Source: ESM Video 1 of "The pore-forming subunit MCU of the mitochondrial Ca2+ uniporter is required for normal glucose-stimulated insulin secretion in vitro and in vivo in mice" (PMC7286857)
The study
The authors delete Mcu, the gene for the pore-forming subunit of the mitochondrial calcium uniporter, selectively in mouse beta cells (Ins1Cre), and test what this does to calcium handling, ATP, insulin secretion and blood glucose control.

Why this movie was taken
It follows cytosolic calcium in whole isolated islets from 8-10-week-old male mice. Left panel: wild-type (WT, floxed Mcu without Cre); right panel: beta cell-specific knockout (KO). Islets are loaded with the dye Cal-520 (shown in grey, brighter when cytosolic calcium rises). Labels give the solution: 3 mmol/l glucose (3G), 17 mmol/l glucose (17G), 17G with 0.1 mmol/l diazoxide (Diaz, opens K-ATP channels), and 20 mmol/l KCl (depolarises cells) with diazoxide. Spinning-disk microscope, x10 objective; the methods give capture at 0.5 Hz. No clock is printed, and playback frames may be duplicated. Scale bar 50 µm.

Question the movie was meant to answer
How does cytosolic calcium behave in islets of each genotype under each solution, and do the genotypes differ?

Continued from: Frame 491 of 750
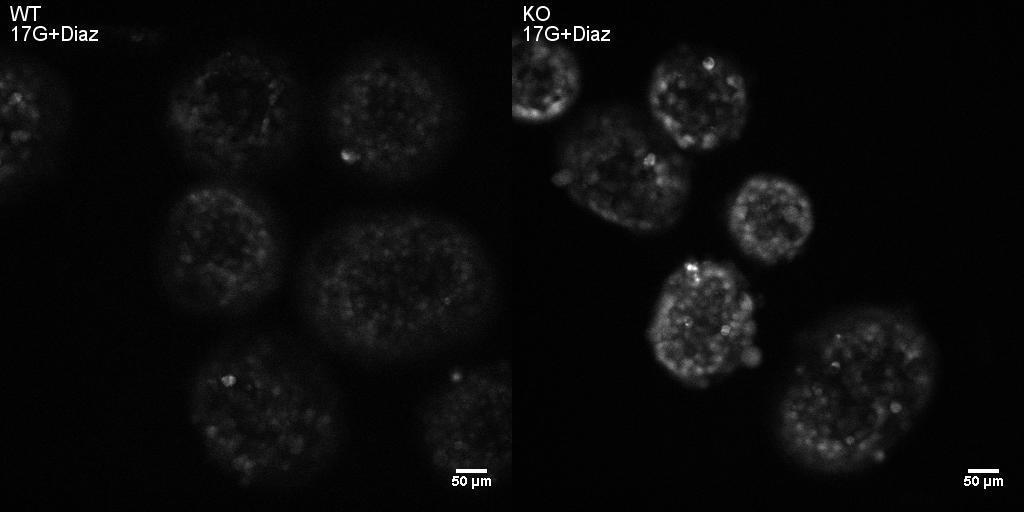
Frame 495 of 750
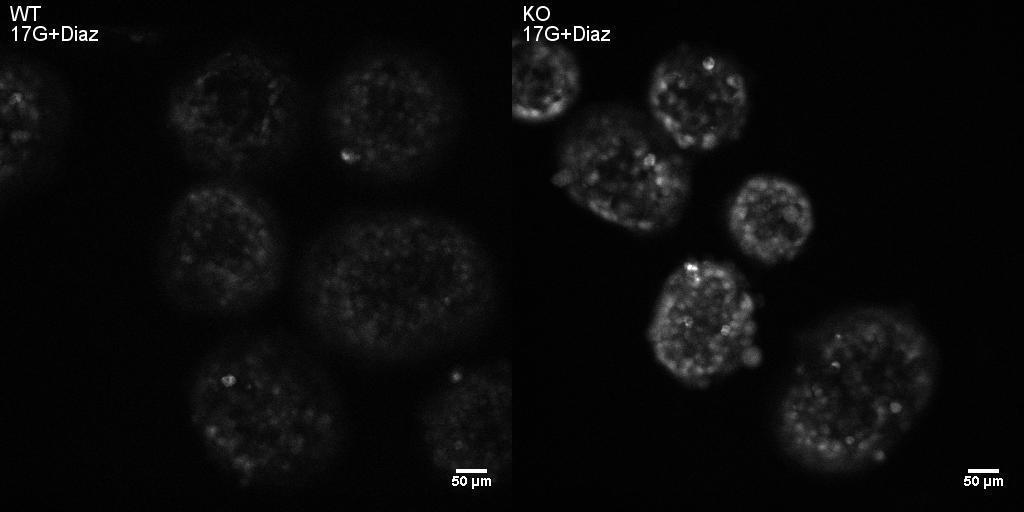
Beta cells in the third KO islet are depolarising again and probably reopening calcium entry, despite the diazoxide label. Its Cal-520 signal above background climbs by about a third over these few frames, through the interior and along the lower margin, continuing the turn that began beside its persistently bright cell. The small central islet and the one below it do not brighten, and the edge islet softens slightly, so this is local recruitment of coupled cells rather than a shared imaging change. The fade before it was therefore most likely the falling phase of this islet's own rhythm, which makes it the third KO islet, after the upper and edge ones, to dip and recover independently. The adjacent upper islet stays high after its own rise. Diazoxide has probably still not opened enough K-ATP channels to silence KO islets.

WT islets brighten for a moment and then fall together with their bright cells, which is again the recording flicker; they still give no evidence of a diazoxide effect.

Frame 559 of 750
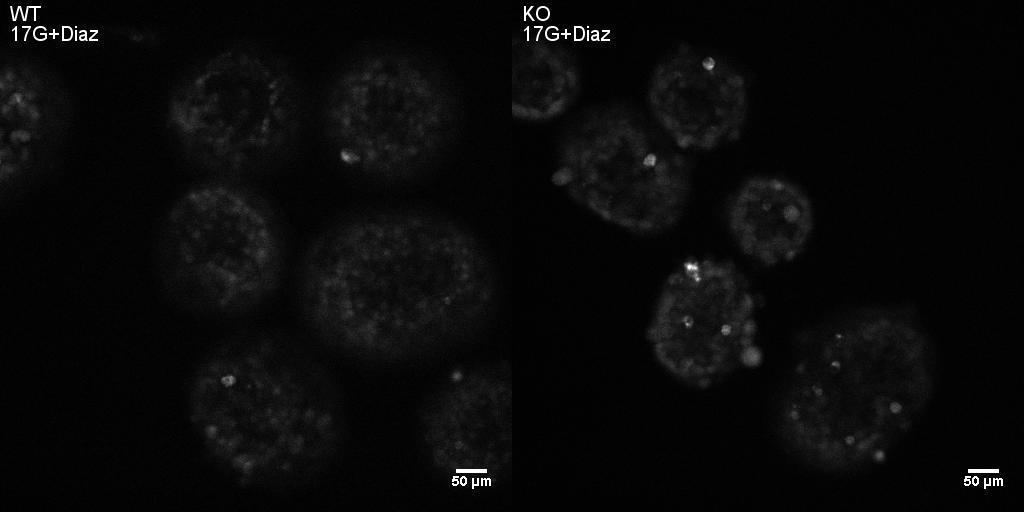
Beta cells in every KO islet now shut down calcium entry, as expected once diazoxide opens enough K-ATP channels to hold them hyperpolarised despite high glucose. Cal-520 falls through the beta cell mass toward its low-glucose level while the persistently bright cells fade much less, so neither focus nor illumination explains it. The edge islet steps down first, the upper and small central islets follow within a few frames, the third and large islets drop mostly in the later half, and the islet below the central one makes its main drop last. Staggered timing fits drug arrival and differing excitability in uncoupled islets, while pumping into the ER and out of the cell probably clears the calcium. Unlike the earlier oscillations, all six are now low together, which supports a delayed drug effect. This clearance does not need beta cell MCU.

WT beta cells stay at their glucose plateau relative to their bright cells throughout, so they are probably still admitting calcium more than 100 frames after the diazoxide label. The drug may be reaching or acting on this preparation later; with one recording of each genotype, this is not yet a genotype difference.

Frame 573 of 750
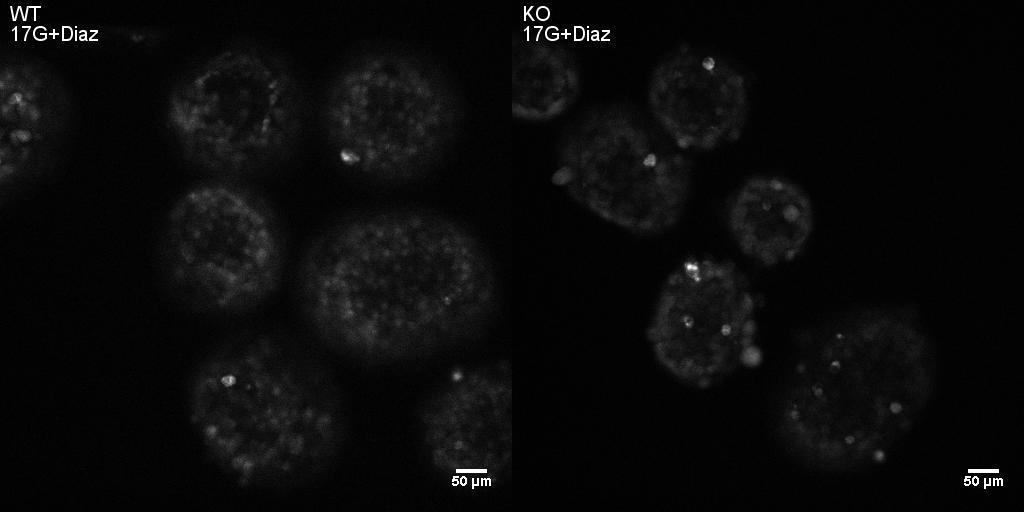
Beta cells in the KO islets remain silenced by diazoxide and are probably clearing the last of their extra calcium. Cal-520 drifts slightly lower across the islets, while the persistently bright cells largely hold. This slow tail, without a rebound in any islet, is what continued pumping into the ER and out of the cell would produce once open K-ATP channels keep voltage-gated entry closed. The upper islet, which fired again soon after the diazoxide label, now stays low with the others, further supporting a drug effect over a resting phase of its own rhythm.

WT beta cells show no convincing calcium change. Their signal brightens late in the interval, but in all islets and bright cells together, so this is the recording flicker. Relative to the bright cells they still sit close to their glucose plateau, so WT beta cells are not yet silenced.

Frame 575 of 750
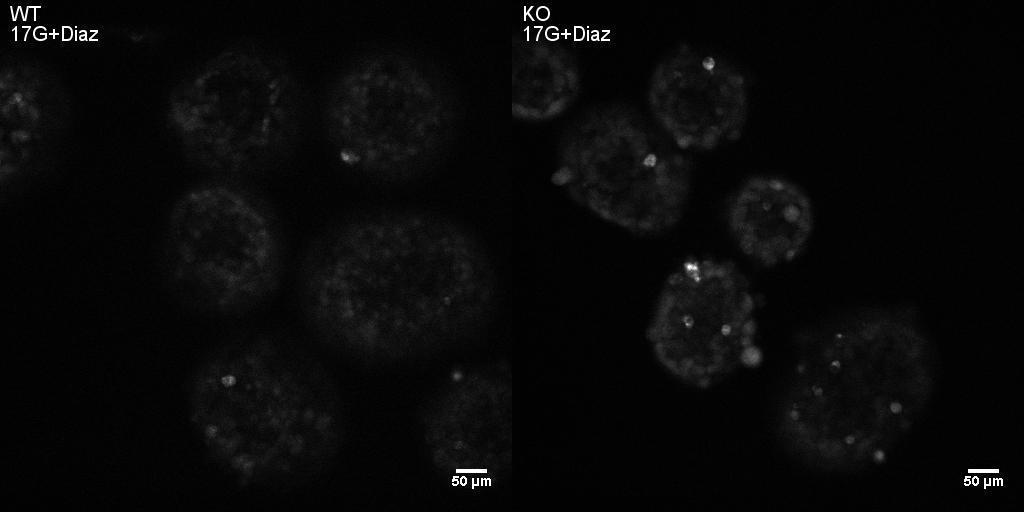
Beta cells of both genotypes show no convincing change in calcium handling over these two frames. WT Cal-520 signal drops, but in every islet at once and in the persistently bright cells of the upper-right and lower islets too. Calcium pumping in separate, uncoupled islets would not be expected to step down together, so this is the recording flicker undoing the brightening just before it. WT beta cells keep nearly the same level relative to their bright cells, close to the glucose plateau, so diazoxide has still not clearly silenced them.

KO beta cells stay low in all six islets, with no rebound and with their bright cells steady, as expected while open K-ATP channels hold the membrane hyperpolarised despite high glucose. WT silencing, when it comes, should dim the beta cells relative to the bright cells. Only from such a low level would a later KCl rise show calcium entry being switched back on.

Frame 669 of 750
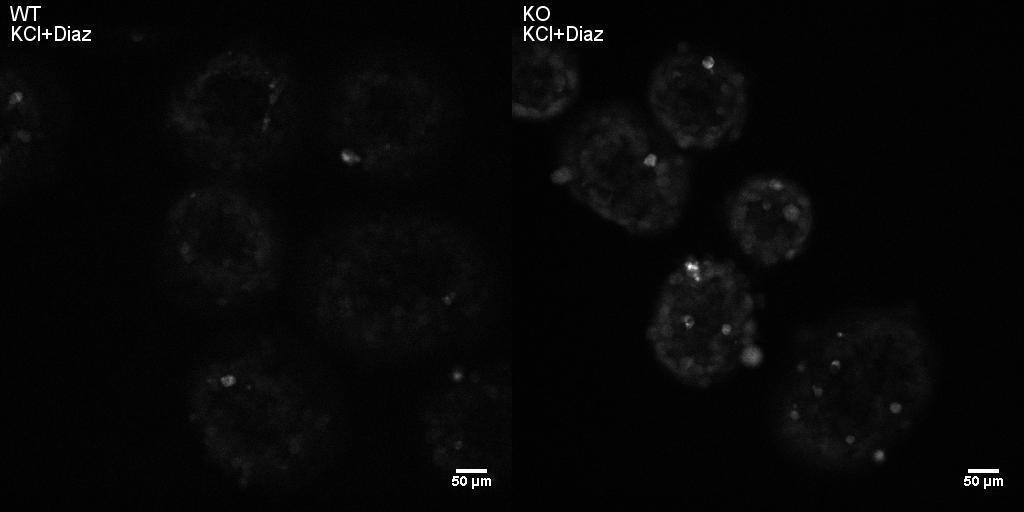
WT beta cells now shut off calcium entry. Cal-520 falls through the beta cell mass of every WT islet relative to the persistently bright cells. The lower islet goes first, dropping within a few frames right at the start, and the other six lose half of their fall about 10-20 frames later. The fall is nearly complete by about frame 605-610, and a low level follows. Unlike the flicker, this change spares the bright cells and lasts. It probably reflects diazoxide finally opening enough K-ATP channels, with pumping clearing the cytosol.

Most of the fall comes before the KCl label appears at frame 601, so it belongs to the diazoxide period. KCl should then depolarise the cells and raise calcium, but WT and KO beta cells both stay low to the end of the interval, so the new solution has probably not yet reached them at an effective level.

WT silencing follows KO silencing by about 50 frames. The two recordings began their glucose response almost together, so a constant difference in perfusion does not easily explain this. A difference in drug delivery at this one switch still could, and one recording of each genotype cannot assign the delay to MCU.

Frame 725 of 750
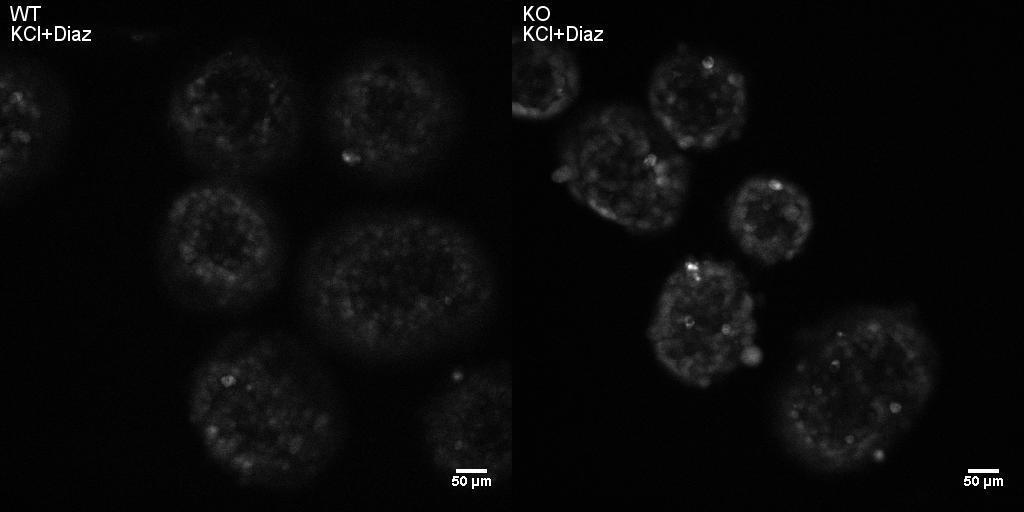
Beta cells of both genotypes now reopen calcium entry, the KCl response that was still missing. With diazoxide holding K-ATP channels open, the membrane should follow the potassium gradient, so 20 mmol/l KCl shifts it positive enough to open voltage-gated calcium channels without a metabolic trigger.

WT islets all start to rise within a few frames of each other, near frame 693; the middle, large central and upper-right islets climb fastest and the lower and cut-off left ones reach half of their rise last. KO islets begin about 14 frames later and also together, including the large islet, with single cells at the lower margin of the third islet and the edge of the small central one standing out early. The persistently bright cells change much less, so this is not recording flicker. Near-simultaneous onset in uncoupled islets, and many cells climbing together within each, are what direct depolarisation by KCl predicts. Glucose had instead started the islets at scattered times.

The wait after the label, roughly 90-105 frames, is about as long as the wait before the first glucose response, although KCl needs no metabolism. Slow solution delivery therefore probably accounts for much of both. Losing MCU leaves depolarisation-driven calcium entry working, but loading and delivery differences limit comparison of its size or timing.

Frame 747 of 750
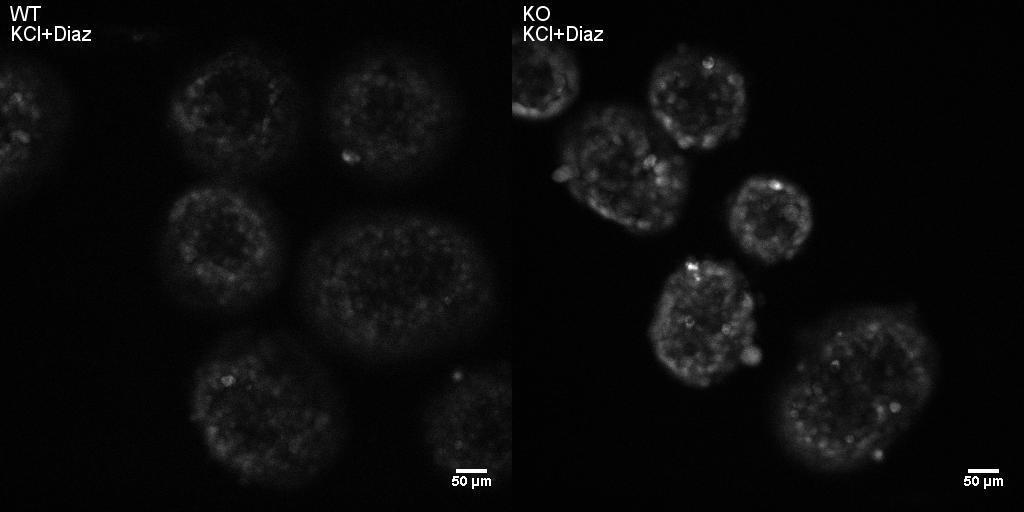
KO beta cells are still building their KCl response: calcium entry continues to outpace removal. Cal-520 climbs gradually by about a fifth to a third in all six KO islets. The persistently bright cells change far less over most of the interval, so the climb is mainly calcium; only a last small jump is shared with them and is probably recording. A slow, broad climb without a wave fits potassium washing in and depolarising all cells directly, with more voltage-gated channels opening as it rises.

Most WT islets reach a plateau. The cut-off left islet and the left margin of the upper-left one still brighten, but the rest gains only a few percent. WT started rising about 14 frames earlier, which explains part of this. Even so, about 40 frames after their own onset, WT islets had returned to roughly their glucose plateau or somewhat above it, whereas KO islets have reached only about 70-90% of theirs and are still climbing. A slower or smaller KCl response in KO is possible, but slower wash-in or dye bleaching could look the same.

Both genotypes thus respond to glucose, fall silent under diazoxide and reopen calcium entry with KCl. Beta cell MCU is not required for any of these steps.

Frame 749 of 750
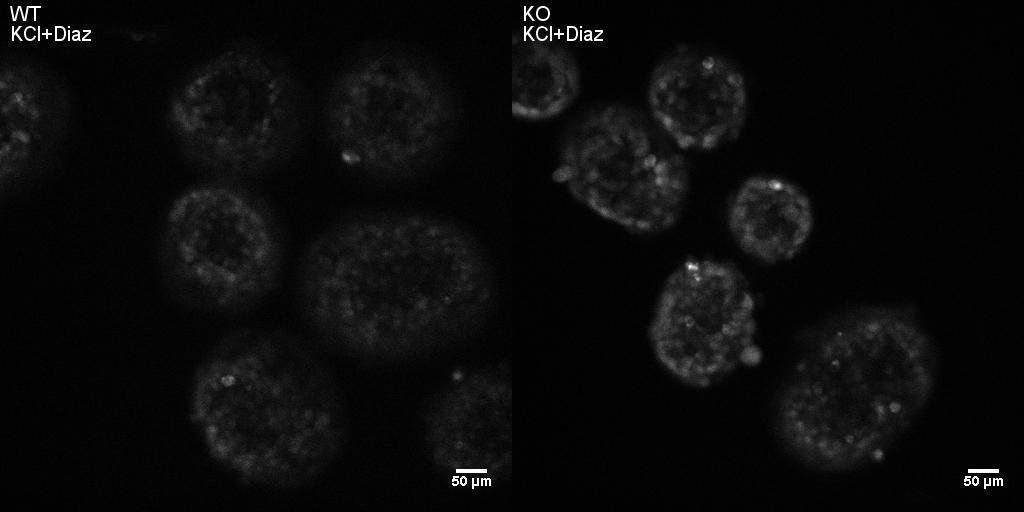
Beta cells of both genotypes end the movie with calcium entry probably still raised by KCl, and neither shows a convincing change over these two frames. KO Cal-520 signal falls by about a seventh, but it does so in all six islets within two frames, and the persistently bright cells and the bright body attached to the islet below the central one dim by much the same proportion. Uncoupled islets and non-responding cells would not be expected to step down in the same instant, so this is a shared recording change, undoing the small jump just before it, rather than the end of the KCl response. KO recordings are therefore not entirely free of the flicker seen in WT, although the slower KO changes, which largely spared the bright cells, still stand.

WT beta cells hold their level. The movie ends before KCl washout, so it cannot show whether KO islets had reached their plateau, or how quickly either genotype would clear this calcium without further entry.

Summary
Beta cells turn glucose into calcium entry: metabolism raises ATP/ADP, K-ATP channels close, the membrane depolarises and voltage-gated channels open. Times are playback frames; at 0.5 Hz without duplicates each would be 2 s, putting the label changes (frames 61, 451, 601) near 2, 15 and 20 min. WT signal flickers as a whole, so WT was judged against its persistently bright cells. WT beta cells were still settling in 3 mmol/l glucose (about 20-60). In 17 mmol/l glucose, calcium rose in both genotypes from about 160-165, in every islet by 193, and peaked by about 185-240. A plateau followed; three KO islets dipped and recovered on it. Under diazoxide, KO islets lost half of their fall by 529-547 and WT islets by 577-597, mostly before the KCl label. KCl reopened calcium entry from about 693 (WT) and 707 (KO), and KO was still climbing near the end. KCl acts directly, yet its lag matched that of glucose, so much of both is probably slow delivery. Pumping into the ER and out of the cell probably cleared calcium throughout.

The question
The movie answers this partly. Beta cells of both genotypes are low in 3G, raise calcium in 17G, fall silent under diazoxide and respond to KCl, so MCU is not required for any step. In single mouse beta cells, MCU silencing likewise left the glucose-evoked cytosolic rise unaffected (PMC3400633). Size is not settled. From frame 1, the KO glucose peak looks larger (about 2.7-4.0-fold against 1.9-3.0-fold), but WT was then still settling. From the level just before the rise, peaks overlap (KO 2.6-4.1, WT 2.3-3.9) and plateaus are alike. KCl points the other way: about 40 frames after onset, WT is back near or above its glucose plateau, KO at about 70-90% of its own. Later diazoxide silencing in WT is clear here but may reflect delivery. Several mice, with matched baselines and perfusion timing, are needed.

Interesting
1. Three of six KO islets dip slowly and recover: the upper (lowest near 301, 401 and 479), the edge (461) and the third (489), each alone while neighbours hold. No WT islet falls by more than about a tenth during its plateau (285-565). I am confident of the KO dips and that WT has none as deep, but not that genotype is the cause: islets share one recording each, and slow oscillations may depend on preparation (they were exceptional in pancreas slices, PMC3554663). Longer recordings at constant glucose from several mice would test it.

2. KO islets stay below their glucose plateau in KCl (745), and WT islets do not. Without MCU, cells might handle this depolarisation differently, or potassium was still washing in. Confidence is low: bleaching and the unstated glucose level in the KCl solution also matter. A longer KCl step with a ratiometric indicator would test it.

3. The large KO islet starts firing on one side, its other side following about 6 frames later; near 340-365 the early half alone loses about a fifth of its signal, then partly recovers by 420. Its beta cells may form partly separate domains through uneven coupling or excitability. Confidence is moderate for the pattern and low for the cause. Three-dimensional imaging with gap-junction block, in both genotypes, would help.

